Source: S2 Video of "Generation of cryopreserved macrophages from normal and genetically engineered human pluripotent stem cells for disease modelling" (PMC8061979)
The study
The authors differentiate human induced pluripotent stem cells (iPSCs) into macrophages, from an apparently healthy male donor line (01279) and from isogenic lines engineered with SNCA A53T, GRN R493X or MECP2 knockout mutations. They compare markers, cytokine release, phagocytosis and gene expression, in live cultures and after freezing and thawing.

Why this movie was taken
It is one of a set of eight, a live and a cryopreserved culture for each line. This one shows unengineered parental 01279 macrophages that were frozen and thawed. Cells were plated at 15,000 per well of a 96-well plate with M-CSF and IL-1beta; 24 h later pHrodo Red-labelled S. aureus bioparticles (0.5 µg per well) were added. Grey is phase contrast; red is pHrodo, whose fluorescence rises as pH falls, as in acidic compartments after uptake. Single panel, IncuCyte S3, 10x, one image about every 2 h for 6 days; printed clock 0d 1h 39m to 6d 0h 0m. Scale bar 400 µm; field 1.75 x 1.29 mm.

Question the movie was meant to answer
Do thawed parental macrophages take up the bioparticles, and how does the red signal change over time?

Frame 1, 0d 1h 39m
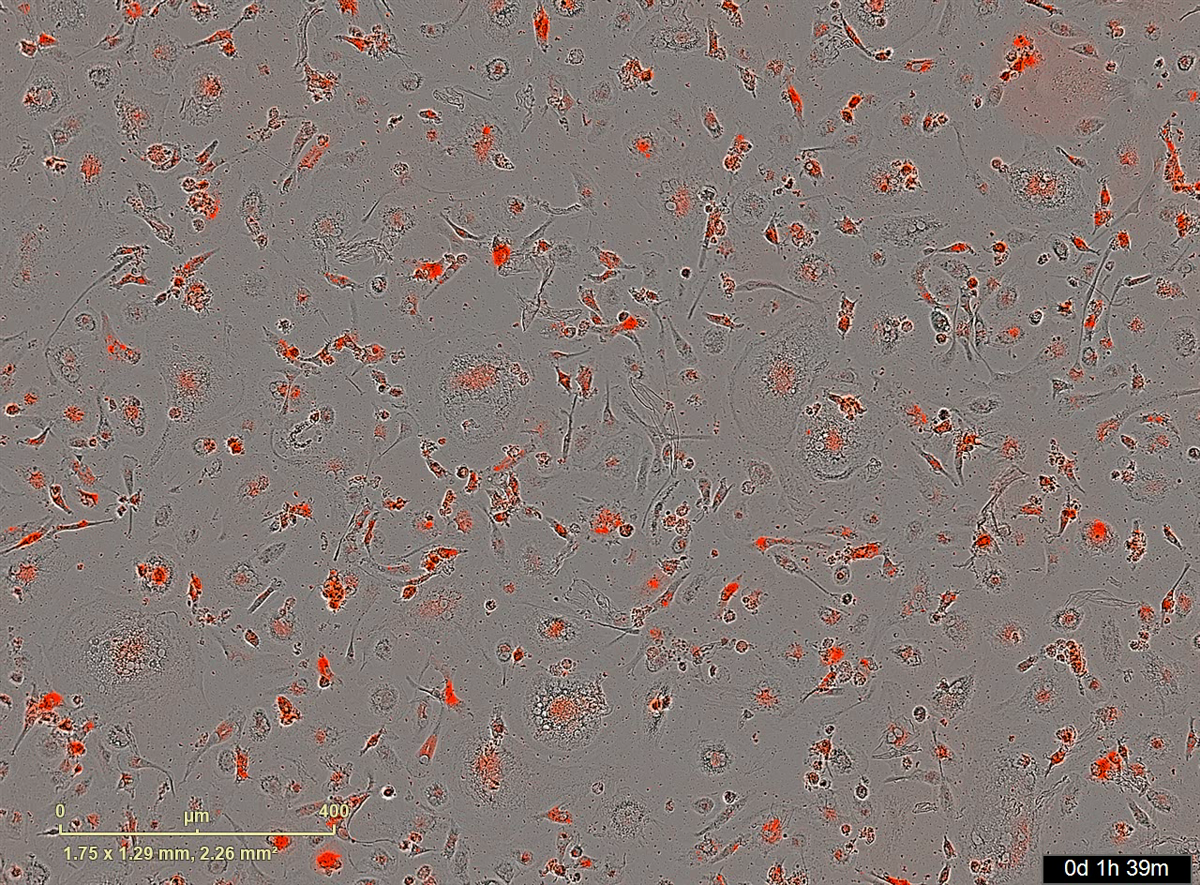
These are human iPSC-derived macrophages, thawed and kept on M-CSF, which supports their survival, plus IL-1beta. Macrophages generally bind bacterial particles through scavenger, complement and other receptors, wrap them in actin-driven membrane, and seal them into phagosomes. The phagosomes acidify through the proton-pumping V-ATPase and fuse with lysosomes. The S. aureus bioparticles are not live, so they cannot multiply, and pHrodo brightens as their surroundings acidify. The experiment therefore tests whether freezing and thawing spared both uptake and acidification, and how long the acidic cargo stays bright.

Under two hours into the record, many cells already carry pHrodo signal, so uptake and acidification are probably well under way. The fine specks between cells are mostly dark, as expected of particles still at neutral pH, though some may be debris. The population is mixed: compact and spindle-shaped cells are often bright throughout, while broad, thinly spread cells hold signal in a granular central zone, consistent with phagolysosomes gathered near the nucleus. A few very large, vacuole-rich cells may be fused, but their nuclei cannot be counted here. Other cells are dim or unlabelled, and some round, refractile ones may be poorly attached or dying. Without a frame before particle addition, some baseline autofluorescence cannot be excluded.

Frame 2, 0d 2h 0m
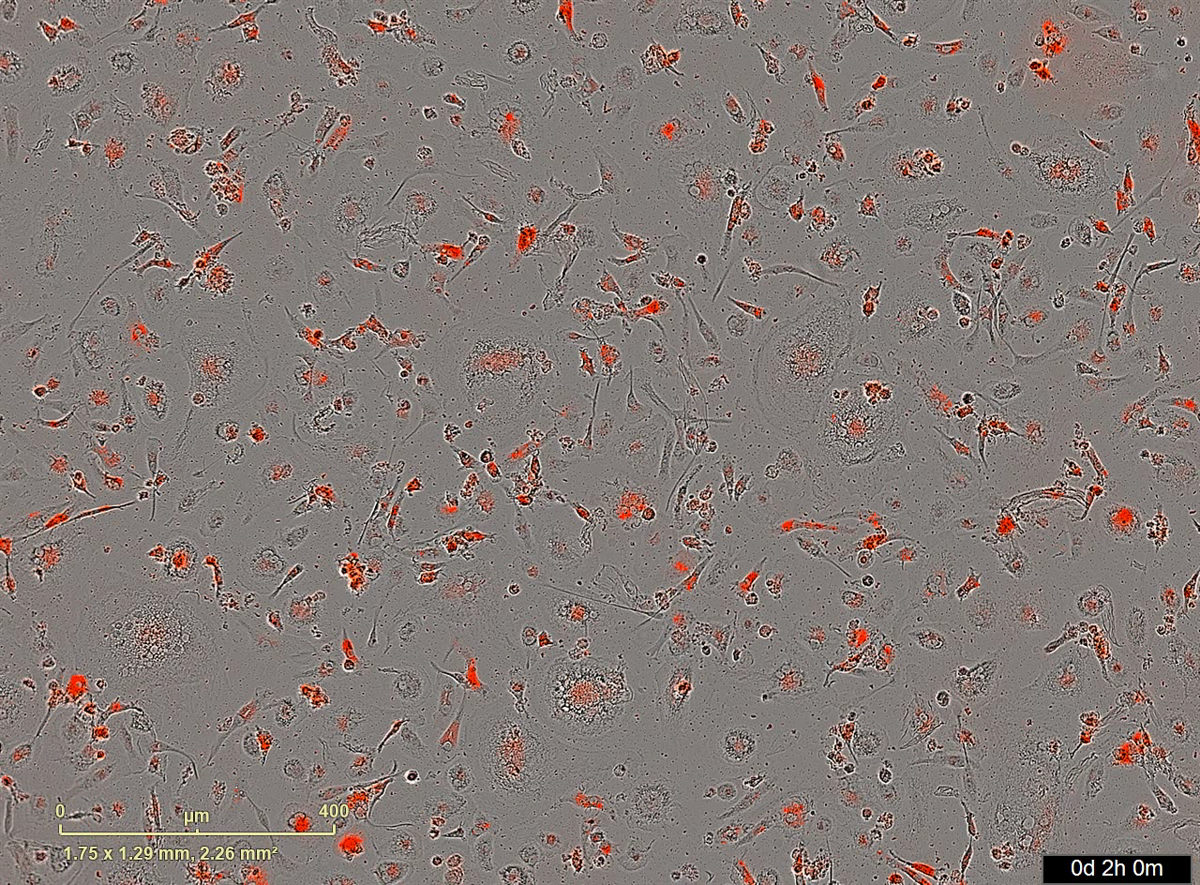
The macrophages hold acidic cargo at much the same level over these 21 minutes, with no clear population-wide rise in pHrodo. In other macrophages, phagosomes can acidify within tens of minutes, so any new uptake here is either modest or masked by cargo already bright. Dark specks remain abundant between the cells, so particle supply does not look limiting, if most of them are bioparticles.

The cells are still actively remodelling. Some compact and spindle-shaped macrophages bend, lengthen or change their contacts with neighbours, probably through actin turnover and adhesion release. The broad, vacuole-rich cells keep their outlines and central signal, as expected of strongly spread, slower cells. The whole field has shifted between images, so only changes relative to neighbours count as movement. No particle can be followed from binding to brightening, so engulfment itself is still inferred.

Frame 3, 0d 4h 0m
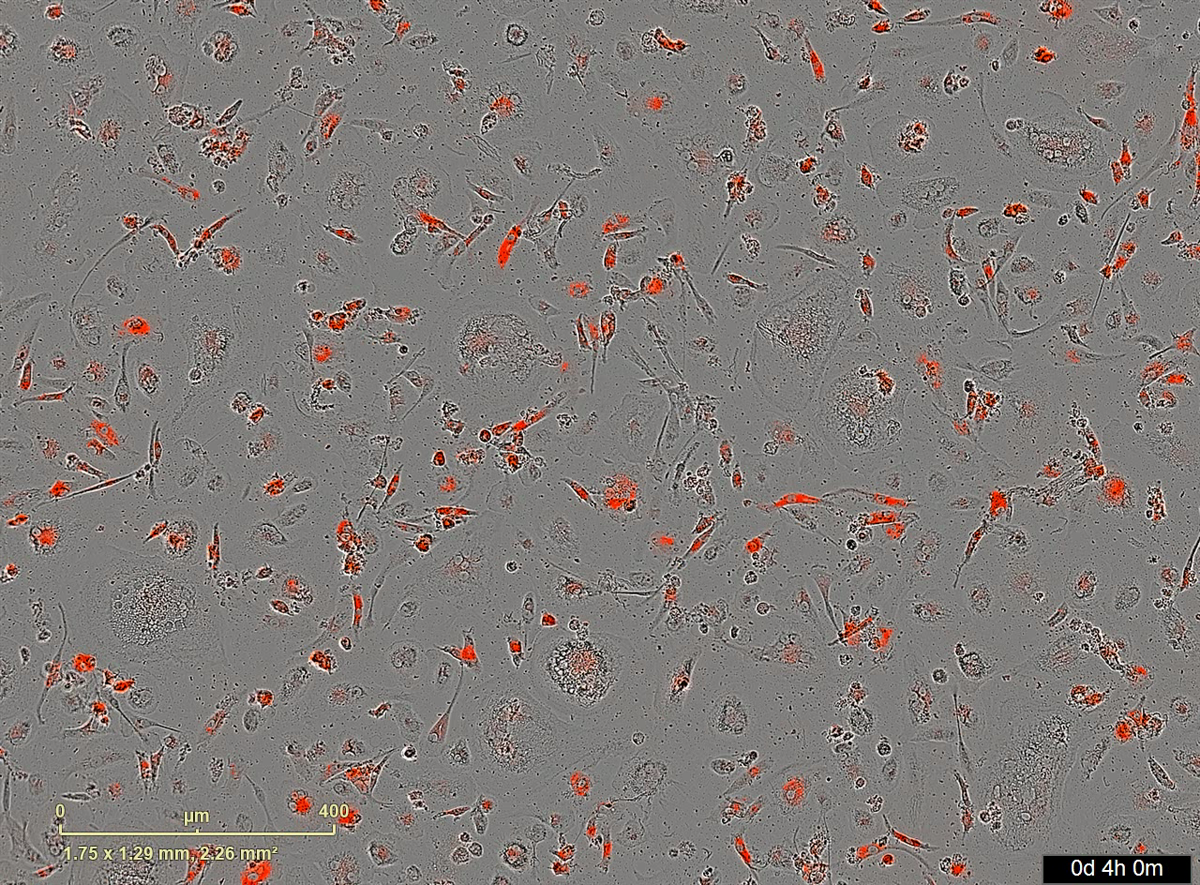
The macrophages are redistributing themselves faster than they are adding acidic cargo. Over two hours the total pHrodo signal does not clearly rise, but it is becoming less evenly shared. Many compact and spindle-shaped cells stay bright, while several of the broadest cells have a fainter central zone than before. In those cells, phagosomes may be losing acidity, or cargo may be degrading or spreading through a larger volume. The vacuoles also look sharper here, so a focus shift could account for some of the dimming.

The smaller cells are clearly motile: a branched bright cell has drawn in its processes beside its rounded neighbours, and elsewhere bright spindle cells have stretched into a line. Carrying cargo therefore has not stopped their actin-driven shape change. One broad cell now shows several smooth, round bodies, which could be nuclei of a fused cell or just large vacuoles. Dark specks persist between cells, so probable prey remains uneaten.

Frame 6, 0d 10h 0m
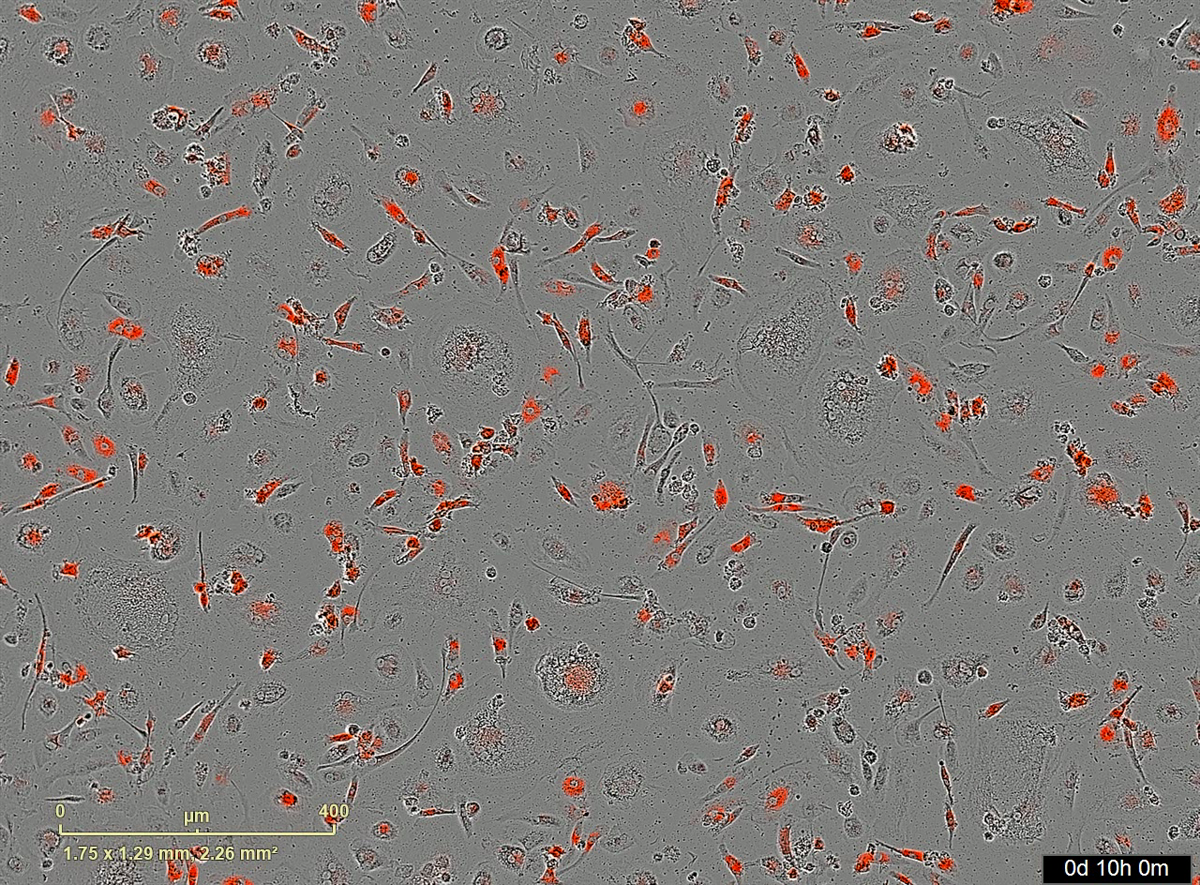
The macrophage population is gaining acidic cargo, while several giant cells lose theirs. Over these six hours the total pHrodo signal climbs by about a quarter, mainly because compact and spindle cells brighten and somewhat more cells become labelled, so uptake, acidification or both are still continuing. The vacuole-rich centres of at least three giant cells fade stepwise over the same time. Bleaching or a focus shift should affect neighbours too, so a real change in those cells is now more likely than the earlier note allowed: weaker acidity, breakdown of labelled cargo, or dilution among many vacuoles. The loss is not universal, since one giant cell below centre keeps a clear pHrodo-positive core that brightens by about half.

Giant cells are also less static than they first seemed. One pulls its vacuole-rich zone into a crescent and then gathers it into a compact disc, probably through cytoskeletal transport of organelles. A bright small cell lying against another giant cell moves off its vacuolated zone intact, so that contact was not engulfment or fusion. Dark specks stay as dense as before, so supply does not appear to limit uptake.

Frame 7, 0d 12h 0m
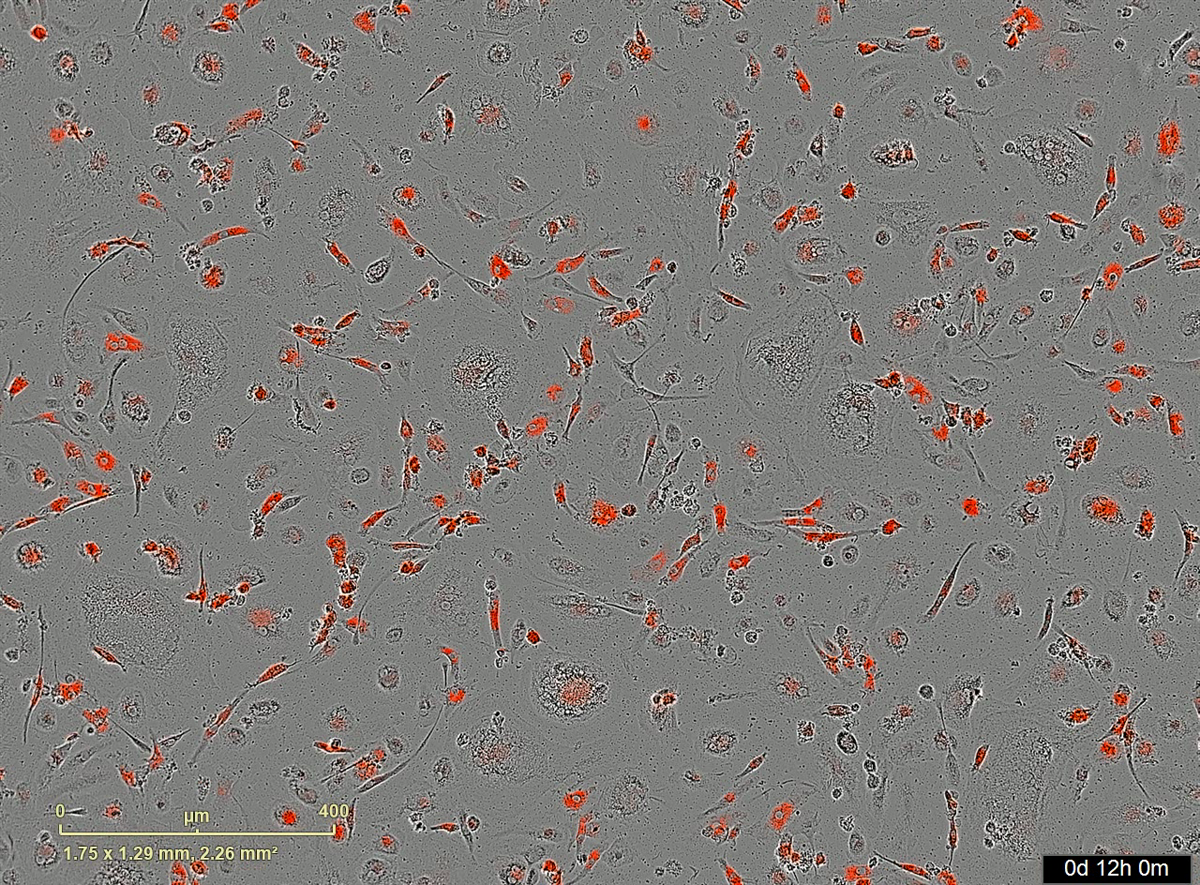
The macrophages add acidic cargo only slowly now, with pHrodo a few per cent higher after two hours, and remodelling inside the giant cells continues. The giant cell toward the upper right gathers its vacuole-rich zone from a wedge into a rounder mass, with several smooth bodies now more distinct and its faint pHrodo weaker still. Another, nearer the centre, arranges its vacuoles around a clearer middle and keeps only a trace of signal near its upper rim. Cytoskeletal transport probably moves these organelles, with acidity falling or cargo being diluted or degraded.

Smaller cells continue to move and change shape while loaded. A pHrodo-positive cell beside the giant cell at the lower left appears to have stretched into a spindle and moved over its granular zone; overlap alone does not show engulfment or fusion. One broad cell shows pHrodo around two smooth, round bodies, possibly two nuclei or large vacuoles. Dark specks remain plentiful, so new uptake, or late acidification of particles already inside, still slightly outpaces loss across the population.

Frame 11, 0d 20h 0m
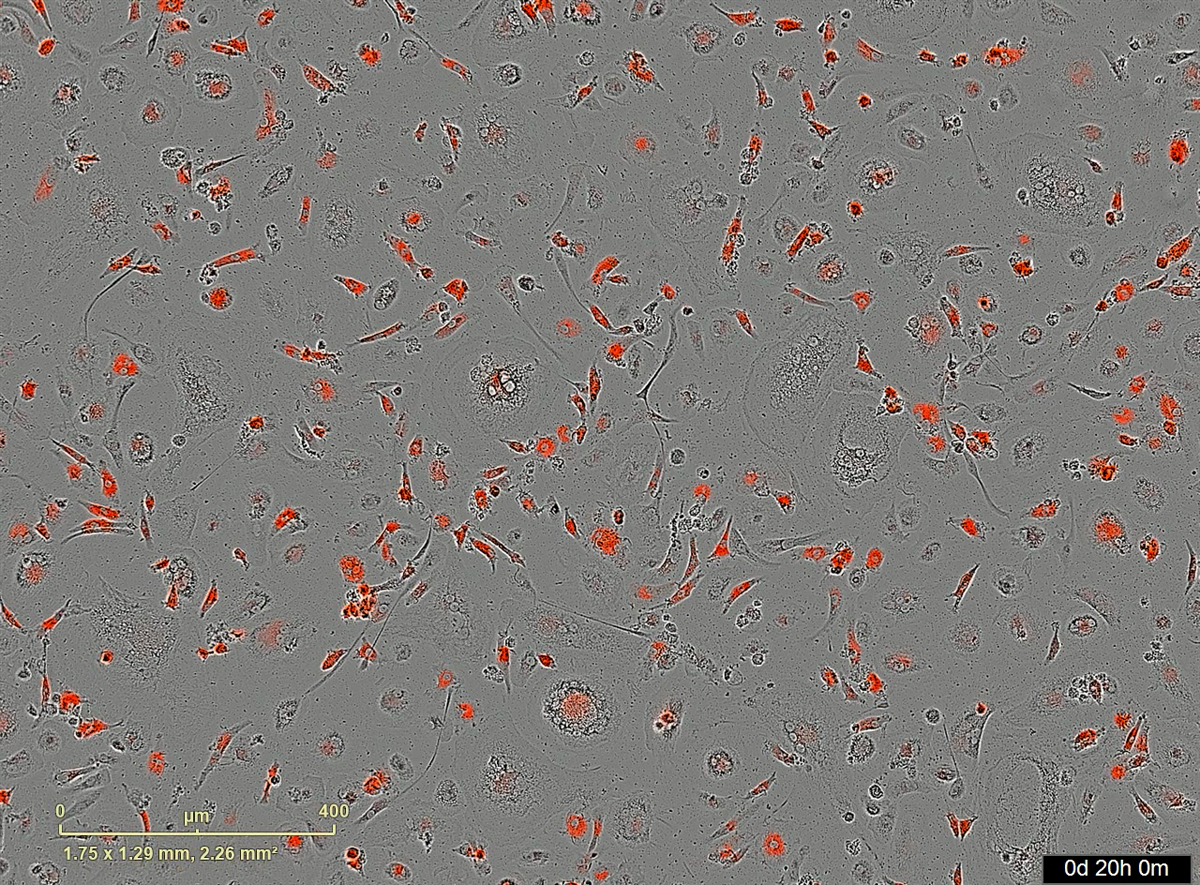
The macrophages reach the top of their loading during these eight hours, with pHrodo highest at about 18 h, some 40% above its level at 4 h. Uptake and acidification have therefore come into balance with loss, while one giant cell shows that its own loss of signal can be reversed. Left of centre, this cell repeatedly reshapes its vacuole-rich zone. A large clear vacuole appears, becomes less distinct, and a small pHrodo-positive focus then emerges in the middle. By 20 h the zone is compact, with several large smooth bodies and pHrodo between them. Cytoskeletal transport is probably regathering cargo-bearing lysosomes, though re-acidification or new uptake could also contribute. Fading in giant cells therefore need not mean that cargo was destroyed. Recovery is not general: the giant cells to its right and at the upper right remain largely unlabelled.

Below this cell, a loose chain of loaded small cells draws into a tight clump over several hours, while spindle cells beside it extend long processes. Adhesion or chemoattraction could drive this; no fusion is visible. Dark specks persist at roughly 1,100 per mm², little changed since the start, so the rise did not visibly deplete them.

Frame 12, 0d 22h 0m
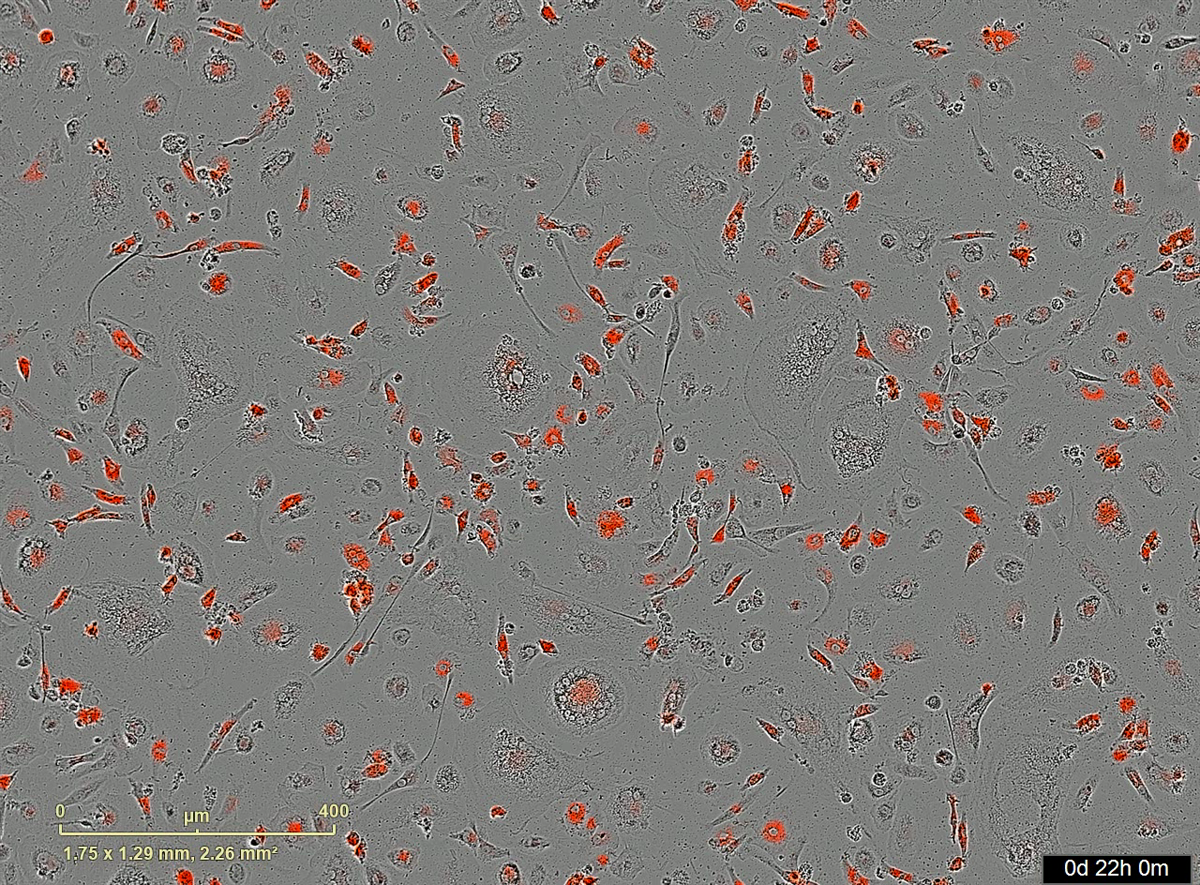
The macrophages still hold their acidic cargo close to its peak, and the giant cells show that their organelle arrangements are readily reversed. In the giant cell left of centre, the cluster of large smooth bodies gives way to an elongated zone around one clear vacuole, with only a little pHrodo near its upper edge, so the earlier signal recovery has not grown. The upper-right giant cell's smooth bodies also become less distinct as its zone spreads into finer granules. They are about 15 µm across, and some have a bright central dot. Vacuoles could be fusing or shrinking, but nuclei of a fused cell could equally have moved out of focus, so their identity stays open.

Cargo can also be repositioned in smaller cells: above the scale bar, a broad cell's diffuse, off-centre pHrodo becomes a central core ringed by granules, consistent with inward lysosome transport. Loaded cells remain motile. At the left, a rounded cell stretches into a spindle, and another reaches end-to-end toward its neighbour. The small-cell clump persists without visible fusion. Dark specks remain plentiful.

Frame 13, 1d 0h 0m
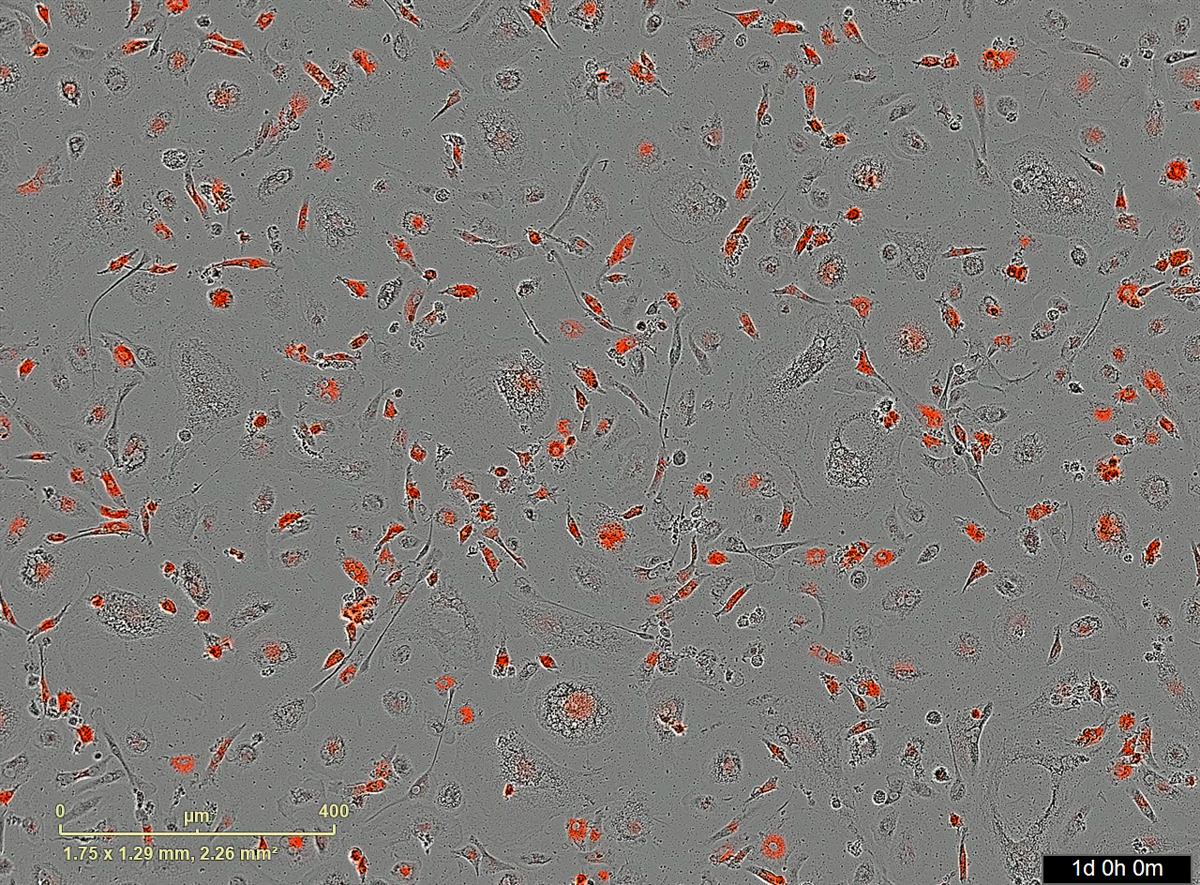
The macrophages still hold acidic cargo near the plateau, while several giant cells draw their vacuole-rich zones together over the same two hours. At the lower left, a sprawling wedge of granules condenses into a compact oval with only a trace of pHrodo. Right of centre, one giant cell narrows its broad zone into a diagonal band, and the cell below it packs its vacuoles to one side, clearing the other. The cell left of centre loses its distinct clear vacuole as its granules close up, with only patchy pHrodo. Inward transport along microtubules with actomyosin contraction probably drives this; compaction without clear brightening suggests that dilution alone does not explain their weak signal.

Loaded small cells now sit at both ends of the lower-left oval, still separate and bright, so contact has not visibly led to engulfment or fusion. Below the persistent clump, a rounded loaded cell stretches alongside a neighbour's long process, perhaps by contact guidance. Dark specks remain.

